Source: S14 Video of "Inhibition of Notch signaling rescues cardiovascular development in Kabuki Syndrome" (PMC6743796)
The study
The authors made zebrafish lacking Kmt2d, a histone methyltransferase gene often mutated in Kabuki Syndrome patients, and examined heart and blood vessel development and its relation to Notch signalling.

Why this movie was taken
It is one of four conditions filmed for comparison (wild type or mutant, each given DMSO solvent or DAPT). This one is a kmt2d zy59 mutant exposed to 50 µM DAPT, a γ-secretase inhibitor that blocks Notch receptor cleavage, from 1 to 2 days post fertilization (dpf), then washed. The live embryo was mounted in agarose at 3 dpf. The kdrl:GFP transgene marks endothelial cells; the image is a confocal maximum projection in inverted greyscale, so GFP signal is dark. Single panel, lateral view, head to the left, on the region where the aortic arches develop. The paper states about 10 h of imaging, one image every 20 min; the file has 20 frames and no clock, so the interval between frames is uncertain. Scale bar 50 µm.

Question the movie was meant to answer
How are the vessels in the aortic arch region arranged, and how do their endothelial cells behave, in a mutant after early DAPT treatment?

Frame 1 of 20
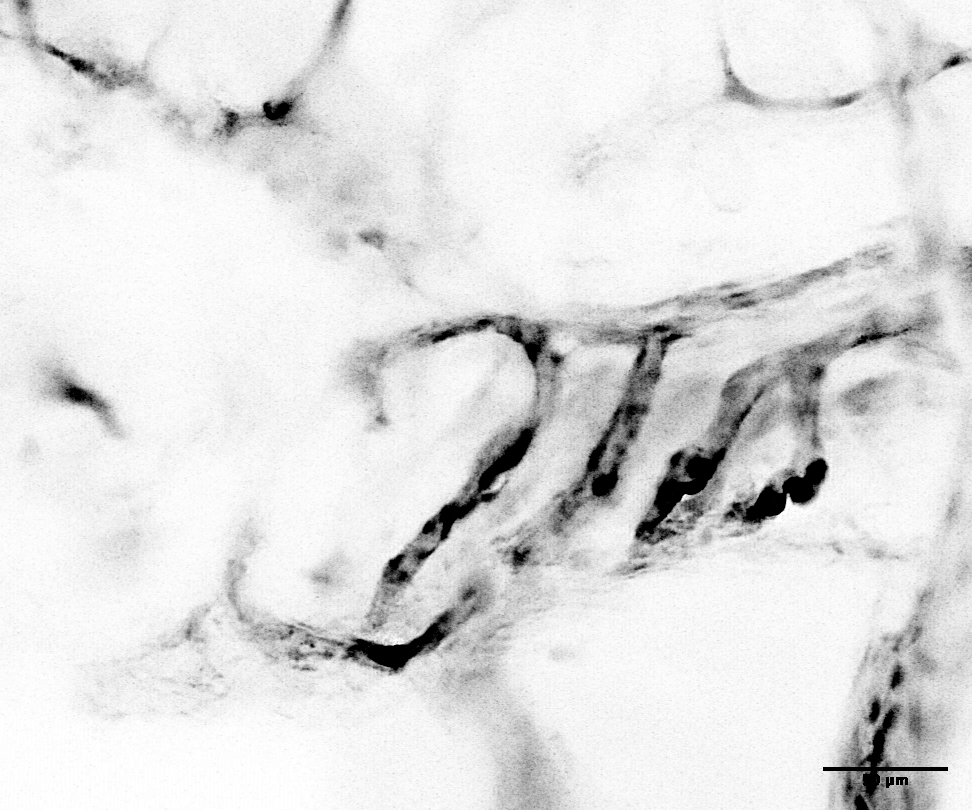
The aortic arches carry blood from the heart's outflow, through the ventral aorta, up each pharyngeal arch to the lateral dorsal aorta; the posterior ones later supply the gills. Endothelial cells line these vessels, and kdrl:GFP marks those cells, not blood flow. In other vessels, Notch helps decide which endothelial cells lead sprouts and which acquire arterial identity. Kmt2d places activating methyl marks on histones, so its loss could shift that signalling indirectly. DAPT lowered Notch cleavage only from 1 to 2 dpf, so the movie tests what vessel pattern and cell behaviour follow that earlier window.

At the start, this mutant has already built four arch vessels, probably arches 3 to 6 from head to tail. The two anterior ones join the long dorsal vessel, probably the lateral dorsal aorta; the two posterior ones converge on a shared dorsal stem. The second has paired walls around a paler core, suggesting a lumen. The posterior two have fainter dorsal segments and compact, intensely GFP-positive cells ventrally. In the third, these already form a continuous group that partly encloses a paler pocket on the head side; in the fourth, a two-lobed group touches a longer head-side cell, about 22 by 10 µm, that tapers into frayed patches. Normal posterior arches have lumens by about 50 h and flow by 52 h (PMC10114070), so at 3 dpf such clusters could mean delayed or abnormal tube assembly, though overlap in the projection could exaggerate them. One frame cannot show whether the arches carry blood, or separate the effects of mutation and drug.

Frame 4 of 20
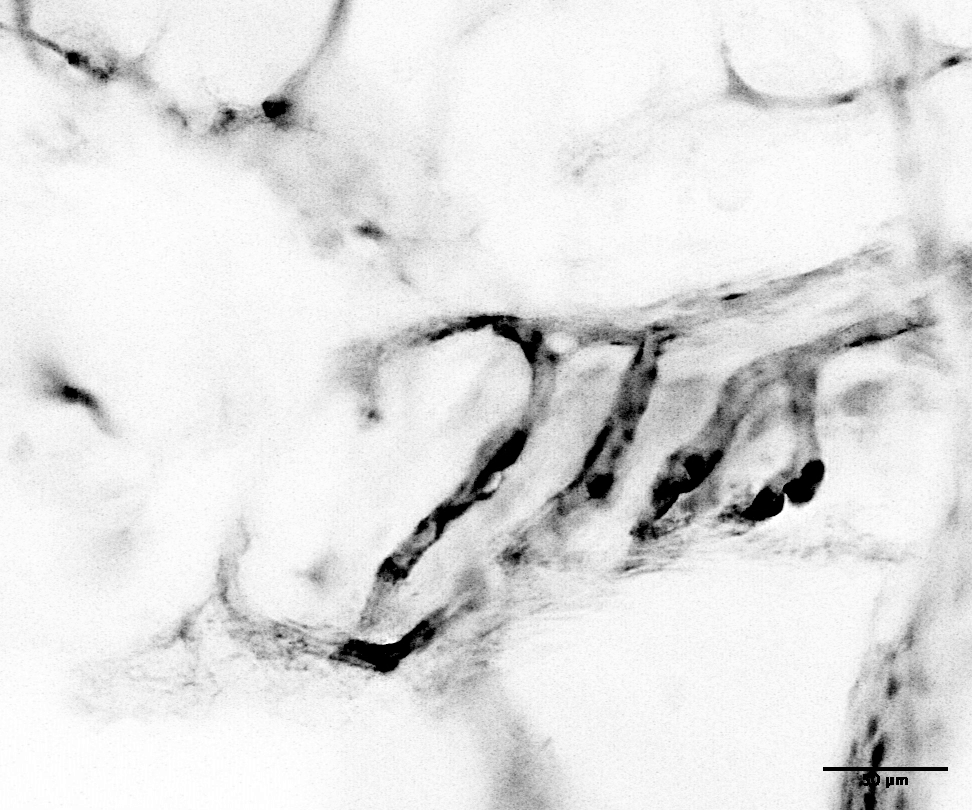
The endothelial cells are remodelling within an arch network that is already laid out: the same four arches keep their dorsal connections, and no new sprout or fusion appears. In the second arch, an intensely GFP-positive cell or process along the head-side wall now reaches about 6 µm further ventrally, past the rounded cell, toward the fainter ventral segment. This is probably a cell elongating or sliding along its neighbours, which would line that segment more continuously; a small tilt of the tissue could account for part of it. The ventral part of the first arch shows a clearer pale core between GFP-positive walls, consistent with a lumen, though not proof of flow.

The ventral cells of the posterior two arches shift slightly but stay compact, and the head-side cell of the fourth keeps its long, tapering shape. Their persistence shows they are not fleeting shapes, yet four frames cannot distinguish slow assembly from stalled, abnormal clustering. No cell visibly divides or detaches. DAPT was washed out earlier, so any drug influence here would be a carry-over effect.

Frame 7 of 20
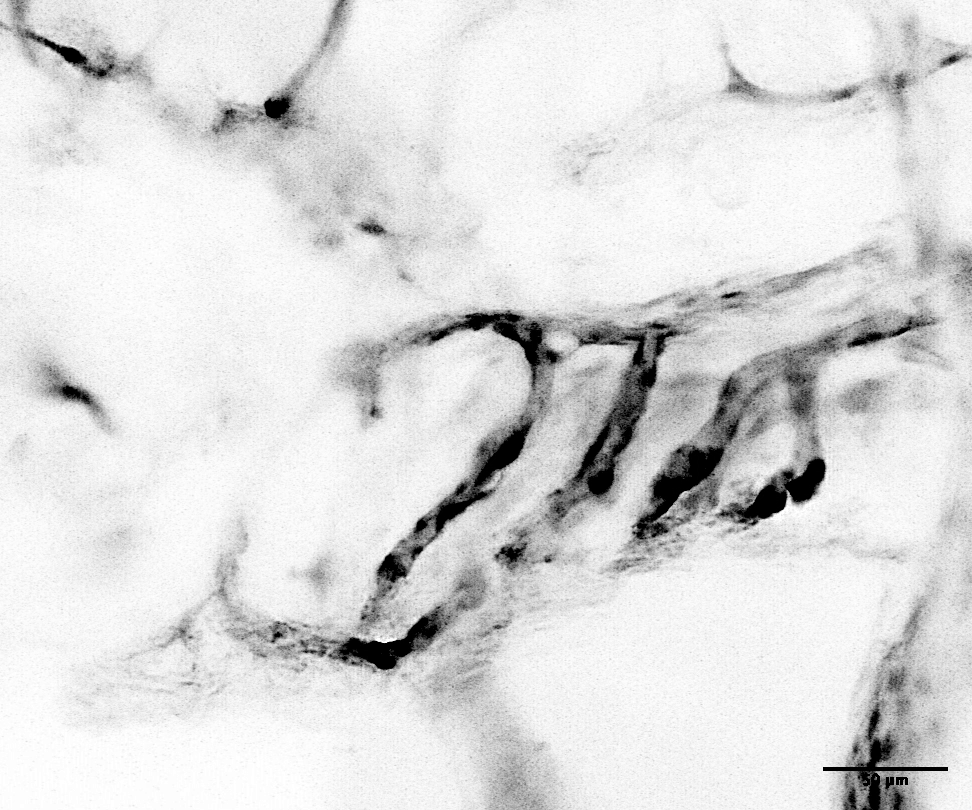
The endothelial cells keep rearranging locally. In the third arch, the ventral group was continuous from the start, but its outline has changed: the notch on its tail-side edge has filled, so the rounded cell and the band below it now form one straighter mass. The cells are probably spreading over one another and tightening contacts, although GFP signal is about a tenth stronger across the whole field here, which helps them blur together. The paler pocket on the head side persists from the first frame without clearing. It could be an early lumen or simply a thinner cell region.

In the second arch, the spots along the tail-side wall have given way to smoother signal, probably as cells flatten or shift. The head-side process that had extended ventrally is drawing back, by about 4 µm, so the extension was brief. In the fourth arch, the head-side cell remains elongated, about 19 µm long, and its neighbour stays compact; a small pale slit showed in the head-side cell midway and has already gone. The pair therefore changes little, which leaves slow or stalled assembly plausible there. The arch connections themselves are stable.

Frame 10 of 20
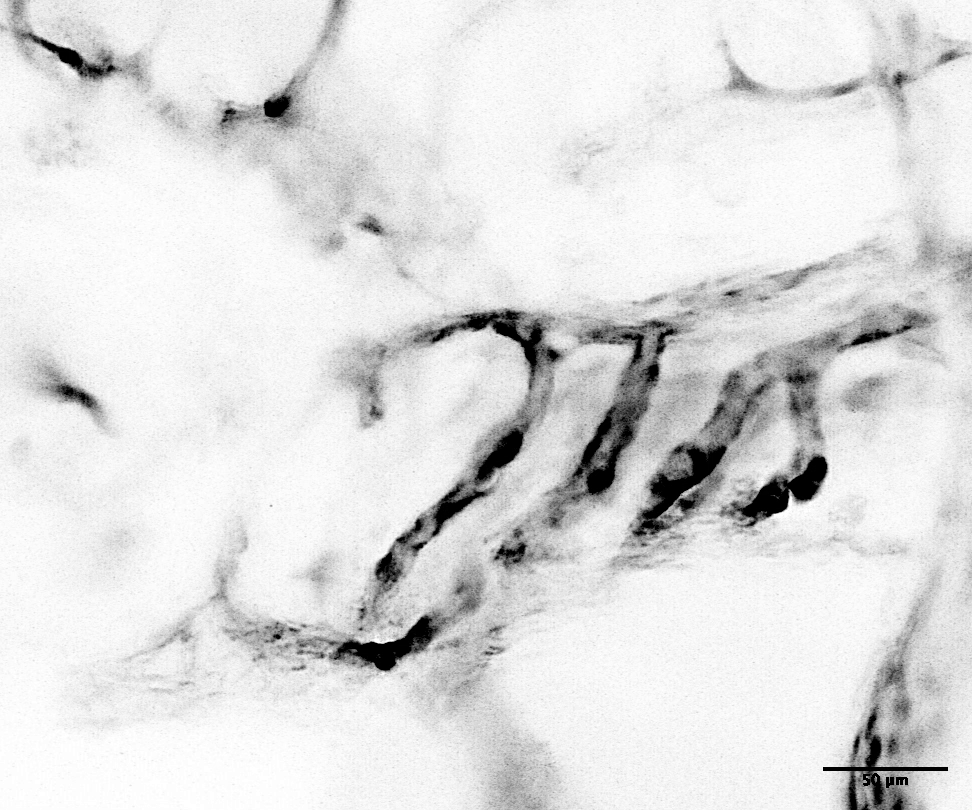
The endothelial cells of the third arch appear to be opening a space within their ventral group. The pale pocket on its head-side edge has grown clearer step by step into an oval, its GFP signal falling by about a quarter, closed on the head side by a thin GFP-positive rim and on the tail side by the intense band. A persistent, enclosed space is consistent with a local lumen, although a large vacuole, a cell moving out of the way or cells curving around one another could look the same. The space does not visibly connect with the dorsal part of the arch, so a continuous channel is not shown. A second small GFP-positive cell or process has also appeared on the tail side of the band.

Where the fourth arch meets the shared dorsal stem, a GFP-positive bar has formed across the vessel, probably an endothelial cell or cell border gathering at the junction. Ventrally in this arch, the head-side cell is still elongated, about 20 µm long, and still touches its compact neighbour. The ventral first arch and the lower second arch keep pale cores between their walls, so the tube-like organisation there is stable. No arch gains or loses a connection.

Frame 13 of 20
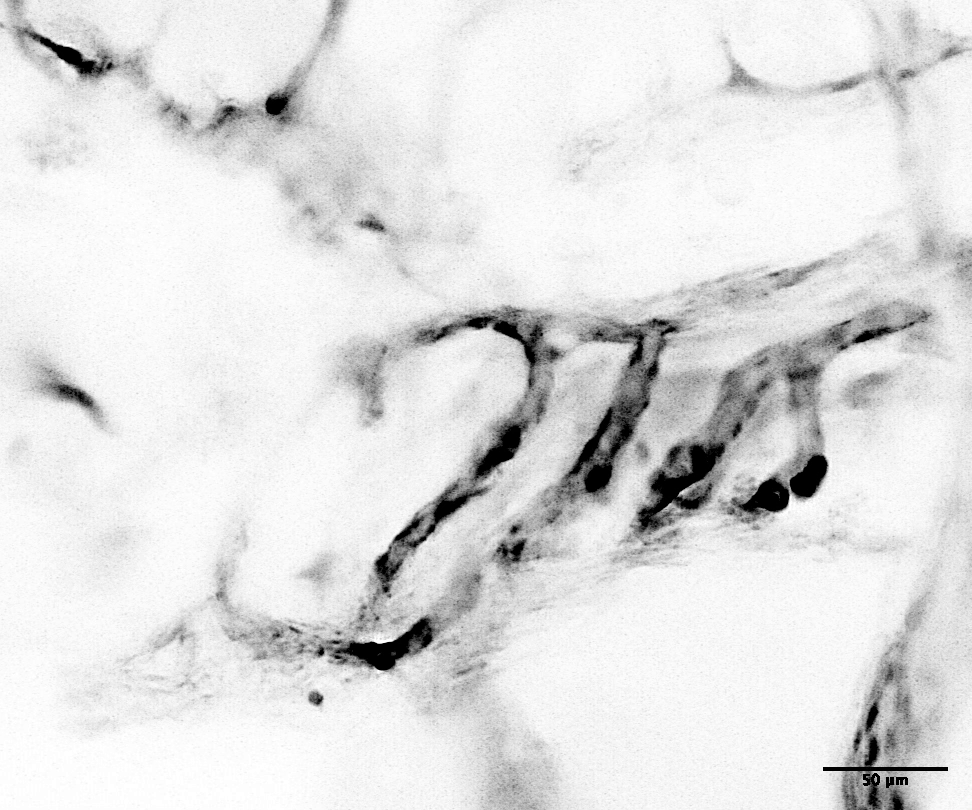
The endothelial cells of the fourth arch have begun to reshape. The head-side cell of the ventral pair is drawing in its tapering end and rounding, shortening from about 20 to 18 µm, and has gained a small pale centre that persists over the last two frames. Its point of contact with its neighbour has been lost, leaving a slight gap. The pale centre may be a vacuole, an early lumen or a cell curled around a space; rounding before division or death is also possible, but neither follows yet. The pair is therefore not simply stalled, but rounding and separating are not obvious steps toward a tube. Dorsally, the bar across this arch's junction with the shared stem has sharpened.

In the third arch, the oval space has not expanded: it is smaller and less evenly outlined, so steady lumen opening is less secure than my last note suggested. Cells are probably still shifting around it. On the tail side of the intense band, the small process has lengthened into a thin curve that borders a second small gap, probably another cell spreading along the arch. The arches keep their dorsal connections, so remodelling remains local.

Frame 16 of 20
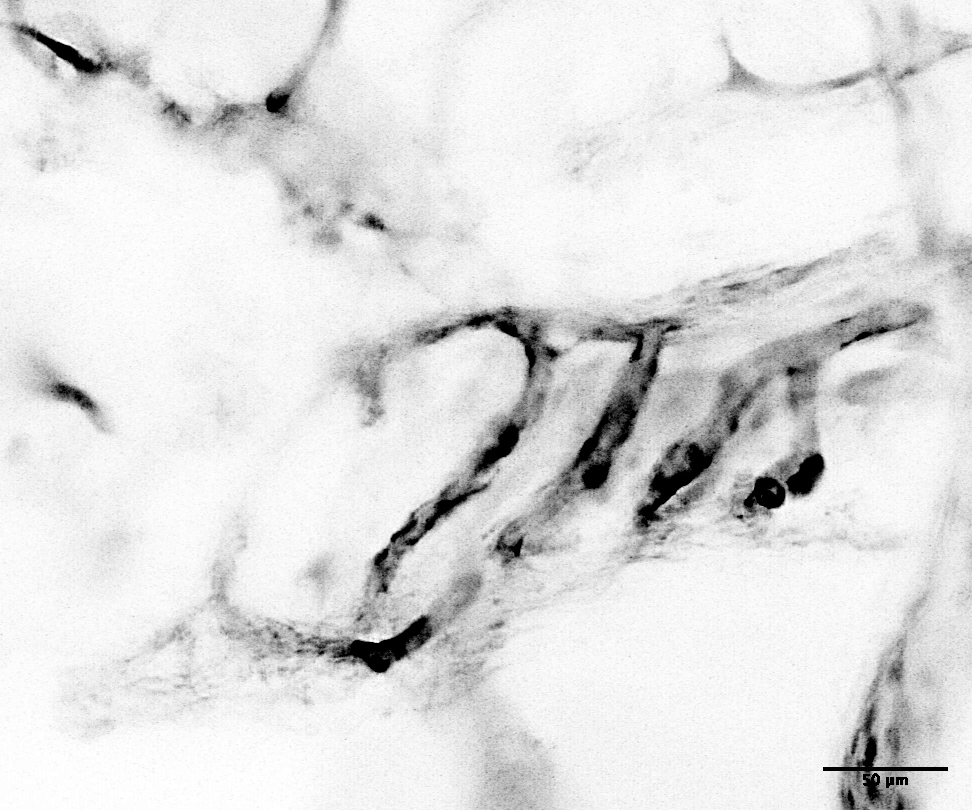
The endothelial cells of the fourth arch keep remodelling. The head-side cell of the ventral pair continues to round, now about 16 µm long and only slightly longer than wide, as its tapering end draws in; faint, patchy GFP signal remains where that end lay. Its pale centre has enlarged into a clear GFP-positive ring. The tail-side neighbour keeps its compact, elongated form, and the narrow gap between the two persists. Division does not follow, so rounding for mitosis is less likely. A vacuole, or a cell wrapped around a small space, fits the ring, but retraction of a cell that is losing its contacts, or the start of degeneration, would also fit. No channel to the arch above is visible.

In the third arch, the thin curved process I took for a spreading cell has faded and flattened against the band, so that extension was short-lived or moved out of focus. The oval space remains small and mottled, so lumen expansion is still not shown. More dorsally, the wall-like strand on the tail side, present from the first frame but weaker afterwards, is somewhat more distinct again. All four arches keep their dorsal connections, so the pattern holds while cells rearrange.

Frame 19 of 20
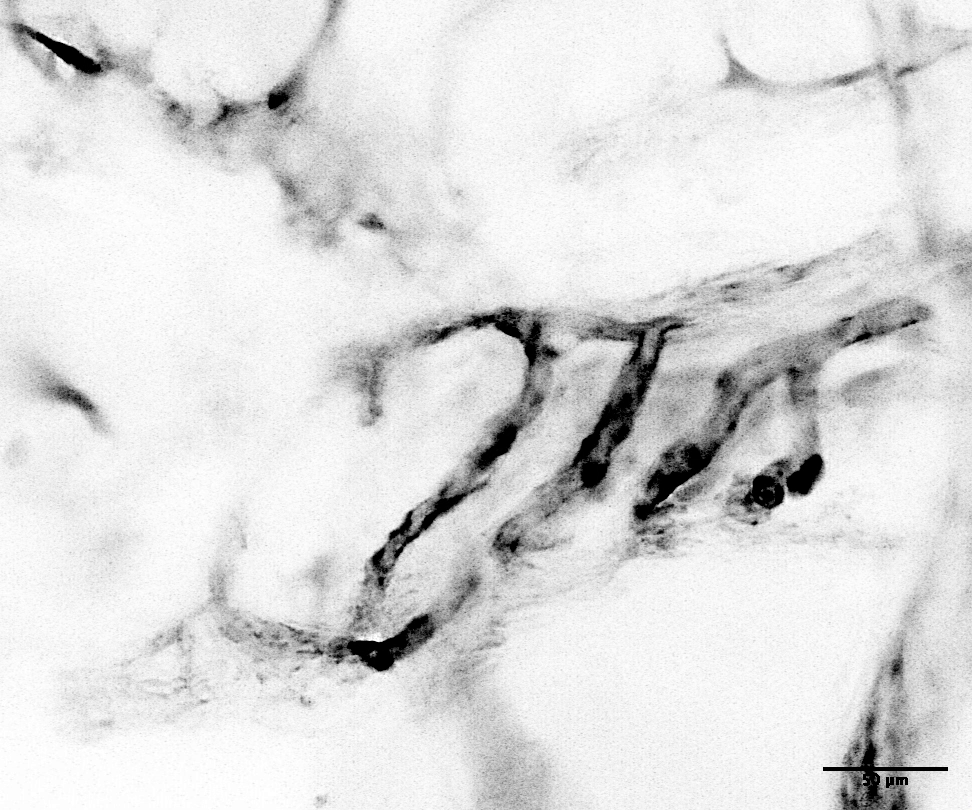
The endothelial cells of the third arch fill in the space within their ventral group again: its pale patches shrink until a grey, mottled area remains beside the intense band, with about as much GFP signal as at the first frame. This weakens my earlier reading of a local lumen. A transient gap between shifting cells, or a vacuole that collapsed, now fits better, although a lumen that opened and closed again remains possible. Dorsally in the same arch, the tail-side strand has become a smoother, more continuous wall running toward the shared stem, probably as cells elongate and align there.

The first arch and the lower second arch keep GFP-positive walls around paler cores, so their tube-like organisation is steadier than the third's. In the fourth arch, the ring-shaped cell is now nearly round, and GFP-positive strands or spots subdivide its pale centre. Faint outlines and small spots lie around it on the head side. These could be thin cell edges or fragments, so vacuolation within a failing cell cannot be excluded. It does not divide, and no channel joins it to the arch above. This mutant therefore maintains its arch connections while the posterior ventral cells remain clustered, but the movie alone cannot assign that clustering to Kmt2d loss or early DAPT.

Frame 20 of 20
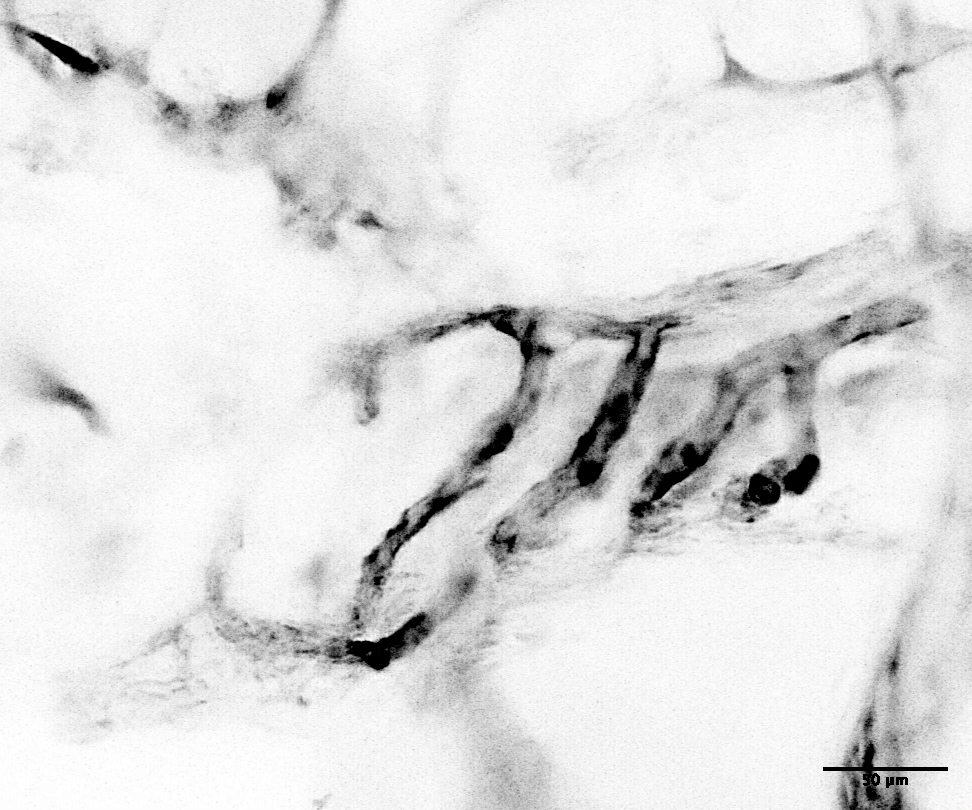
The endothelial cells keep the same arch network to the end, with only small local rearrangement over this last interval. In the third arch, the mottled pocket on the head side of the intense band hardly changes, and the rounded, strongly GFP-positive cell that has stood beside it from the start is still there. The pocket therefore ends much as it began, after clearing midway and filling again, as expected of cells shifting around a gap, though an unstable lumen remains possible. In the fourth arch, the ring-like cell's pale centre is less distinct, but one frame cannot separate collapse of a vacuole from a small change in focus. Its outline stays round, and the gap to its neighbour remains.

Overall, this mutant keeps four arches with stable dorsal connections after early DAPT, without visible sprouting or division. Tube-like walls persist in the two anterior arches, while the posterior ventral cells remain clustered yet mobile. Whether that reflects Kmt2d loss, a lasting DAPT effect or delayed assembly needs comparison with the other three conditions.

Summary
The aortic arches link the heart's outflow to the dorsal aorta, and their endothelial lining must change from clustered cells into continuous tubes. The 19 intervals span about 6.3 h at the stated 20 min, or about 10 h if the stated duration is right. This mutant already has four arches at frame 1, probably arches 3 to 6, and keeps their dorsal connections to the end. The endothelial cells of the two anterior arches keep walls around paler cores; in the second, a cell or process extends about 6 µm ventrally by frame 4 (about 1–1.6 h) and has drawn back by frame 10. In the third arch, the ventral group encloses a pale pocket from frame 1, which clears by frames 10 to 11 (3–5 h) and fills again by frames 17 to 19. In the fourth, the head-side cell of the ventral pair shortens from about 22 to 14 µm and rounds, mostly after frame 10; its pale centre persists from about frame 11, is ring-like at frame 16 (5–8 h) and is less distinct at frame 20. No sprouting or endothelial division is visible.

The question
The movie answers the question partly. It clearly shows the arrangement: two anterior arches join the long dorsal vessel, and two posterior arches share a dorsal stem (frames 1 to 20). It also shows endothelial cells rearranging within this network, through transient extension (frames 4 to 7), a space that opens and refills (frames 10 to 19) and rounding of one cell (frames 10 to 20), while posterior ventral cells stay clustered. It does not show whether those spaces are lumens, because a maximum projection hides depth and kdrl:GFP does not report flow. Against the study's movies of embryos not given DAPT at 3 dpf, this embryo falls between the two genotypes: the wild type has straight tubular arches with loops at their ventral ends, and the mutant has thin strands and broken, irregular arches. That would fit partial improvement by DAPT, but single embryos cannot show it; variation between mutants could explain the difference.

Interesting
1. The rounding cell of the fourth arch loses its tapering end, separates from its neighbour and gains a pale centre, with faint spots around it later. It could be forming a vacuole or local lumen, curling around a space, or degenerating. I am confident of the rounding and the pale centre, but unsure of their meaning. Membrane and nuclear reporters in single optical slices, a cell-death marker and an injected vascular tracer would distinguish these.

2. Strong GFP signal sits mainly in the ventral posterior arches, while the dorsal segments are fainter. Strong ventral signal is not abnormal in itself, because the wild-type arches also have it, but there it outlines open loops, probably early gill vessels; here it forms compact masses without visible loops. Delayed loop formation is my guess. Following mutants to 4–5 dpf, with junction staining and Notch reporters across all four conditions, would test it.

3. Outside the arches, GFP signal along a head vessel condenses into an intense spindle, from under 10 µm long at frame 1 to over 30 µm by frame 14. An endothelial cell may be elongating or raising its kdrl:GFP, or moving into focus. I am confident of the change and unsure of its cause. Single-cell labelling and tracking in depth would tell.

